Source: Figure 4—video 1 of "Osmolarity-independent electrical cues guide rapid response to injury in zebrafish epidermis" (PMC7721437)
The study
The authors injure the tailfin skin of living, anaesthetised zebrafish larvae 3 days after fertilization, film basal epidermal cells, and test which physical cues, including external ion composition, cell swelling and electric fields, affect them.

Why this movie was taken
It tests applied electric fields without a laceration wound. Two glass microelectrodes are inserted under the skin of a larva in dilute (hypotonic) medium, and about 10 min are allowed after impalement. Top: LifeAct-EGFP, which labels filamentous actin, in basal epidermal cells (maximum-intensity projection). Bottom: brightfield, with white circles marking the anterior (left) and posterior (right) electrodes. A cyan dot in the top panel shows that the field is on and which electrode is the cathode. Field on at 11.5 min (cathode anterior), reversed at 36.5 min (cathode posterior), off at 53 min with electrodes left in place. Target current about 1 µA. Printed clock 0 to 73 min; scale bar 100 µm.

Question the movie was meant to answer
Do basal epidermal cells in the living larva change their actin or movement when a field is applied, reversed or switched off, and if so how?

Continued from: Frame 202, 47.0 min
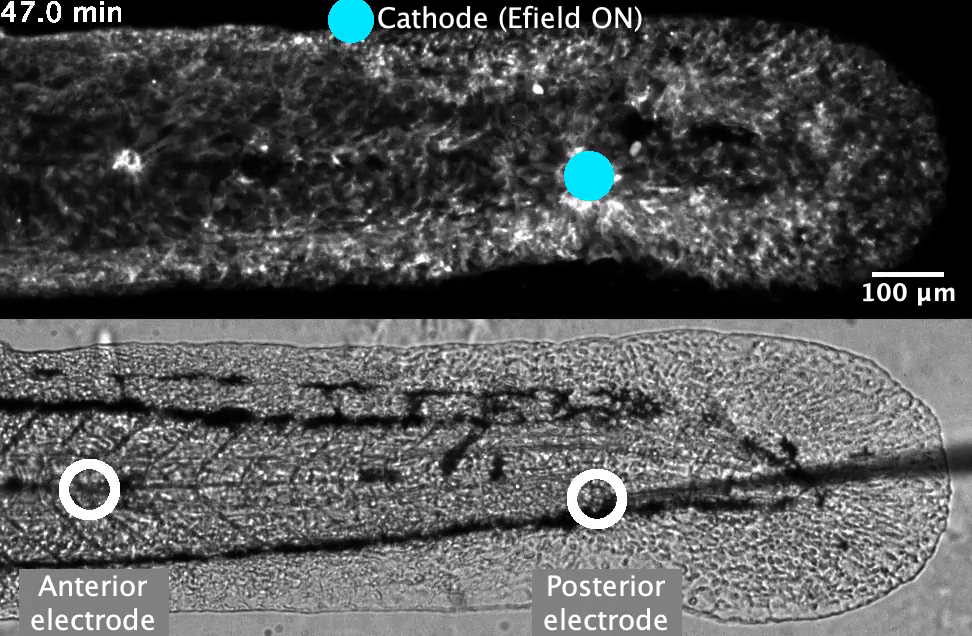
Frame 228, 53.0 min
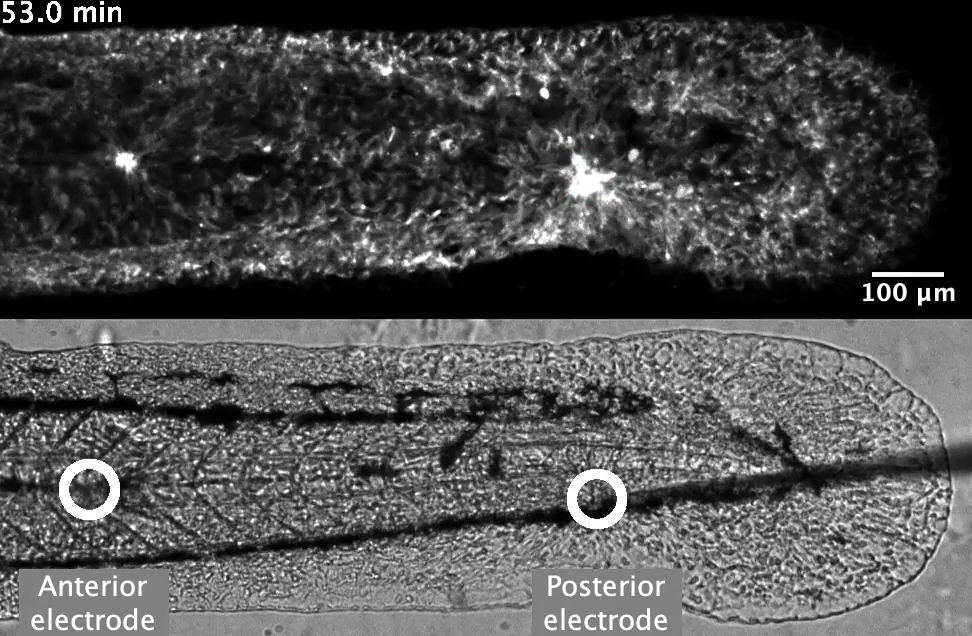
The basal cells keep converging on the posterior cathode right up to switch-off, strengthening the case that they read field direction. Cells ahead of it still move posteriorly at about 1 to 2 µm/min, those behind it move anteriorly at 0.5 to 1 µm/min, and the streaming has spread to cells nearer the anode. The LifeAct margin of the ventral fin fold recedes another 15 µm or so and its notch widens anteriorly, while the brightfield fin outline holds almost still. The trunk shifts dorsally by about 7 µm, which explains only part of this, so the basal layer is probably sliding beneath a periderm that stays put. Elongated, actin-rich streaks along the ventral flank and around the electrode point toward the cathode, probably cells stretched along their path.

With the field marker gone, a dense star of LifeAct is exposed at the electrode, probably crowded, overlapping cells; when it formed was hidden. Near the anode, the actin ring tightens into a compact spot with faint spokes. It still draws in neighbours, but only within about 100 µm, whereas inflow at the cathode reaches beyond 250 µm. Impalement-site contraction alone therefore explains the cathodal gathering poorly, though it may contribute.

The field has only just gone off, so this is the starting point for testing whether convergence outlasts the cue.

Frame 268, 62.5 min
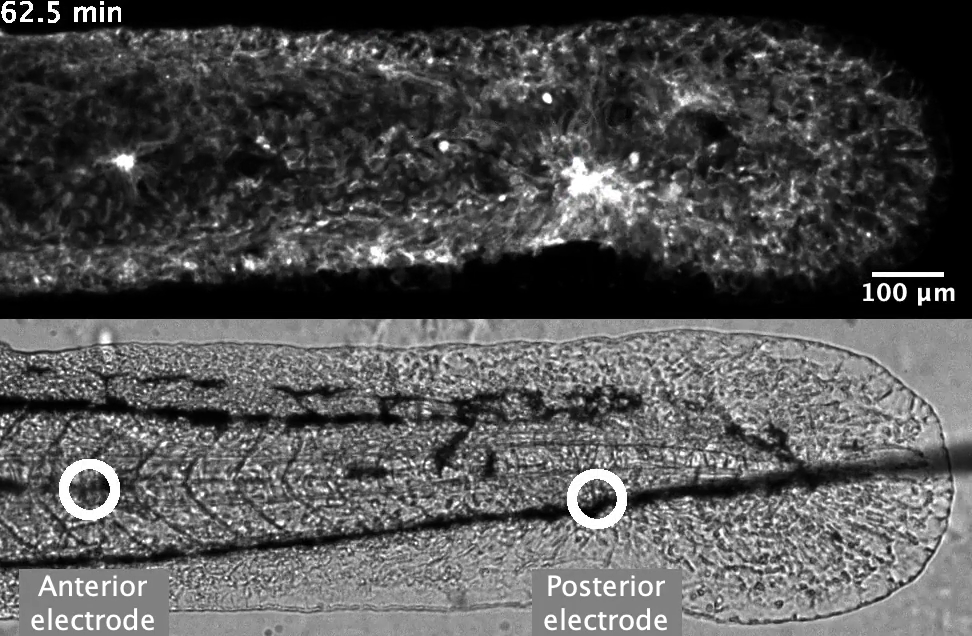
Without the field, the basal cells coast on toward the former cathode before slowing, and they do not disperse. Close to the electrode, flank cells keep moving posteriorly at about 1 µm/min for some 5 min and nearly stop by about 60 min. Farther away the run-on lasts longer: the anterior flank peaks at just over 1 µm/min only after switch-off, and the dorsal fin fold still moves at about 0.6 to 1 µm/min at 62 min. Residual polarity fading over minutes could explain this, but the outward-travelling, late-stopping motion also suggests that cells pull or recruit their neighbours. The LifeAct margin of the ventral fin notch recedes about 10 µm more, mostly by 57.5 min, then stalls.

The dense actin star stays at the former cathode, and many ventral streaks still point toward it. Crowding, adhesion and actin tension could maintain that arrangement, as could a local wound signal from the impalement.

The cells remain active: curved actin fibres become clearer dorsal to the star, and an irregular clump in the flank condenses into a compact spot, perhaps a rounding or dying cell. Faint, isolated rings appear in the vacated rim of the ventral fin fold, probably cells left behind. Flank cells show more curved, loop-like edges but no restored honeycomb. The compact spot at the former anode persists without drawing in more neighbours. Muscle boundaries sharpen too, so focus may contribute to clearer outlines.

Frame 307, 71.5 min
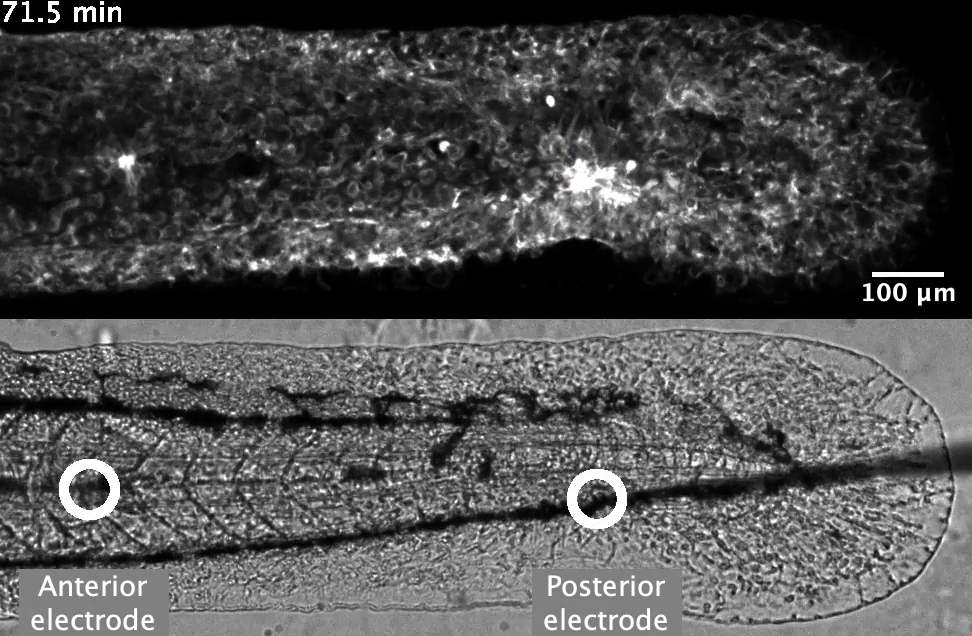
The basal cells relax their cathode-directed arrangement without visibly dispersing. Ventral to the former cathode, the long LifeAct streaks shorten and lose their shared alignment after about 66.5 min, and the bright, smooth actin edge lining the fin notch becomes fainter and more uneven. Cells there are probably letting go of stretched, tension-bearing actin as the field-induced polarity decays. Radial creases around the electrode also soften in brightfield, which fits falling tension, although focus has shifted.

Travel dies away unevenly. Flank cells near the former cathode have stopped, while those in the dorsal fin fold and anterior flank still creep posteriorly at about 0.4 to 0.9 µm/min at first and slow steadily, so the most distant cells are the last to settle. Between the electrodes, flank cells replace wisps with short arcs and small, rounded loops. This suggests partial return to cortical actin, but not the original honeycomb; many cells still look unsettled.

The dark patch dorsal and posterior to the star, probably a neuromast, becomes less distinct as outlines appear around it. The notch margin barely moves, and the dense star persists. Tension alone is therefore unlikely to keep the cells gathered; crowding, adhesion or local impalement damage could. The compact spot at the former anode also remains, with no new gathering.

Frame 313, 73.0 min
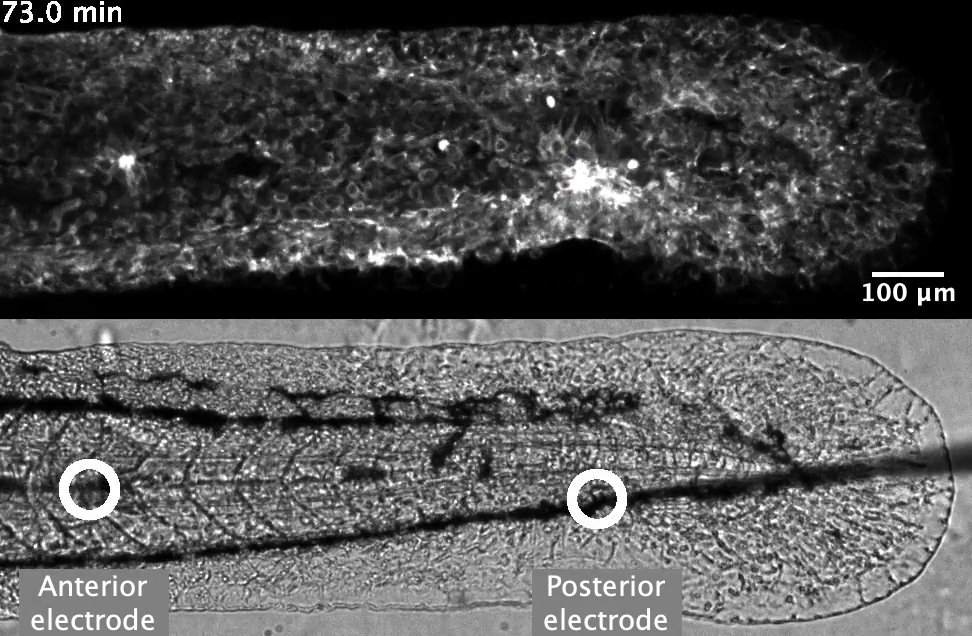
The basal cells stay where they gathered, 20 min after switch-off, with little net movement in this last 1.5 min. The actin-rich star at the former cathode, the fin-notch margin and the compact spot at the former anode all hold position. Flank cells keep their short arcs and loops, without a restored honeycomb or a new shared direction. The contrast of the brightfield image flickers by a few percent, so small LifeAct changes at the same time are best not read as biology. The dark, probably neuromast, patch dorsal and posterior to the star is still traceable.

Across this movie, then, basal cells remodelled actin within minutes of the field starting, crept toward the anterior cathode, reversed and converged faster on the posterior cathode, and coasted to a stop over roughly 5 to 15 min once current ended. The field therefore probably supplies direction without a laceration, while crowding, adhesion or impalement damage preserves the outcome; one larva cannot exclude a contribution from injury.

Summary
Basal epidermal cells lie beneath the periderm, whose seal and ion transport sustain a voltage across the skin. In other epithelia, wounding collapses this voltage locally and creates a field directed toward the wound (PMC3621860). Here, electrodes supply the field without a laceration.

Until 11.5 min the basal cells were a stationary honeycomb with cortical LifeAct, disturbed only beside the posterior electrode. Within about 3 min of switch-on, actin left the outlines, and by 17–19.5 min it formed curved edges and streaks, probably lamellipodia and stretched cell sides. Cells between the electrodes then crept toward the anterior cathode, at roughly 0.1–0.4 µm/min at first and up to about 0.9 µm/min by 36 min, while the caudal fin did not.

After reversal at 36.5 min, a brief tail shortening displaced tissue. From about 41 min, basal cells streamed toward the posterior cathode from both sides at up to about 2 µm/min, leaving a notch in the ventral fin sheet and a dense actin star by 53 min. With the field off, cells near the electrode coasted for about 5 min, and more distant cells for 10–15 min. Streaks relaxed and rounded loops appeared by 73 min, but the star and notch persisted.

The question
Yes, in this larva. Basal cells reorganise actin when the field is applied: compare 0–11.5 min with 14–19.5 min. They travel toward whichever electrode is the cathode: slowly anterior at 16–36 min, then posterior at 41–53 min. Isolated zebrafish basal cells are also cathode-directed (PMC11463530). Switch-off ends travel gradually without dispersing the cells (53–73 min).

The first-period travel is small, individual cells cannot be followed throughout, and only one larva is shown. Tail contraction, impalement damage and focus changes add uncertainty. Flank pigment shifts about 14 µm dorsally between 41 and 53 min, so deeper tissue explains part of the margin's retreat, but not the posterior streaming.

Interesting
1. The basal-layer margin recedes by over 30 µm from 39 to 53 min while the brightfield fin outline mostly stays put, and clear pockets line the caudal fin edge at 53 and 73 min. Basal cells may slide away from an anchored periderm, or fluid may separate the layers. Decoupling is fairly likely; its cause is uncertain. Two-colour periderm and basal labels with optical sections would test this.

2. Travel is several-fold faster, and gathering strong, only in the second period. Earlier exposure may prime cells, or the electrodes may differ in depth or leak. Confidence is low. Starting with a posterior cathode in fresh larvae, while recording current and local voltage, would separate these.

3. Posterior travel in the anterior flank starts late and peaks just after switch-off, and the cells farthest from the cathode stop last. Cells may pull or recruit neighbours, or simply lose polarity slowly. The timing is clear, the cause is not. Mosaic labels, or cutting the sheet between near and far cells, would test it.

4. An actin cable closes into a compact spot beside the former anterior cathode only after it becomes the anode, drawing in cells within about 100 µm. It is probably a small wound closing, which would make impalement or anodal damage a local cue. Death and calcium reporters, and current-free impalements, would help.

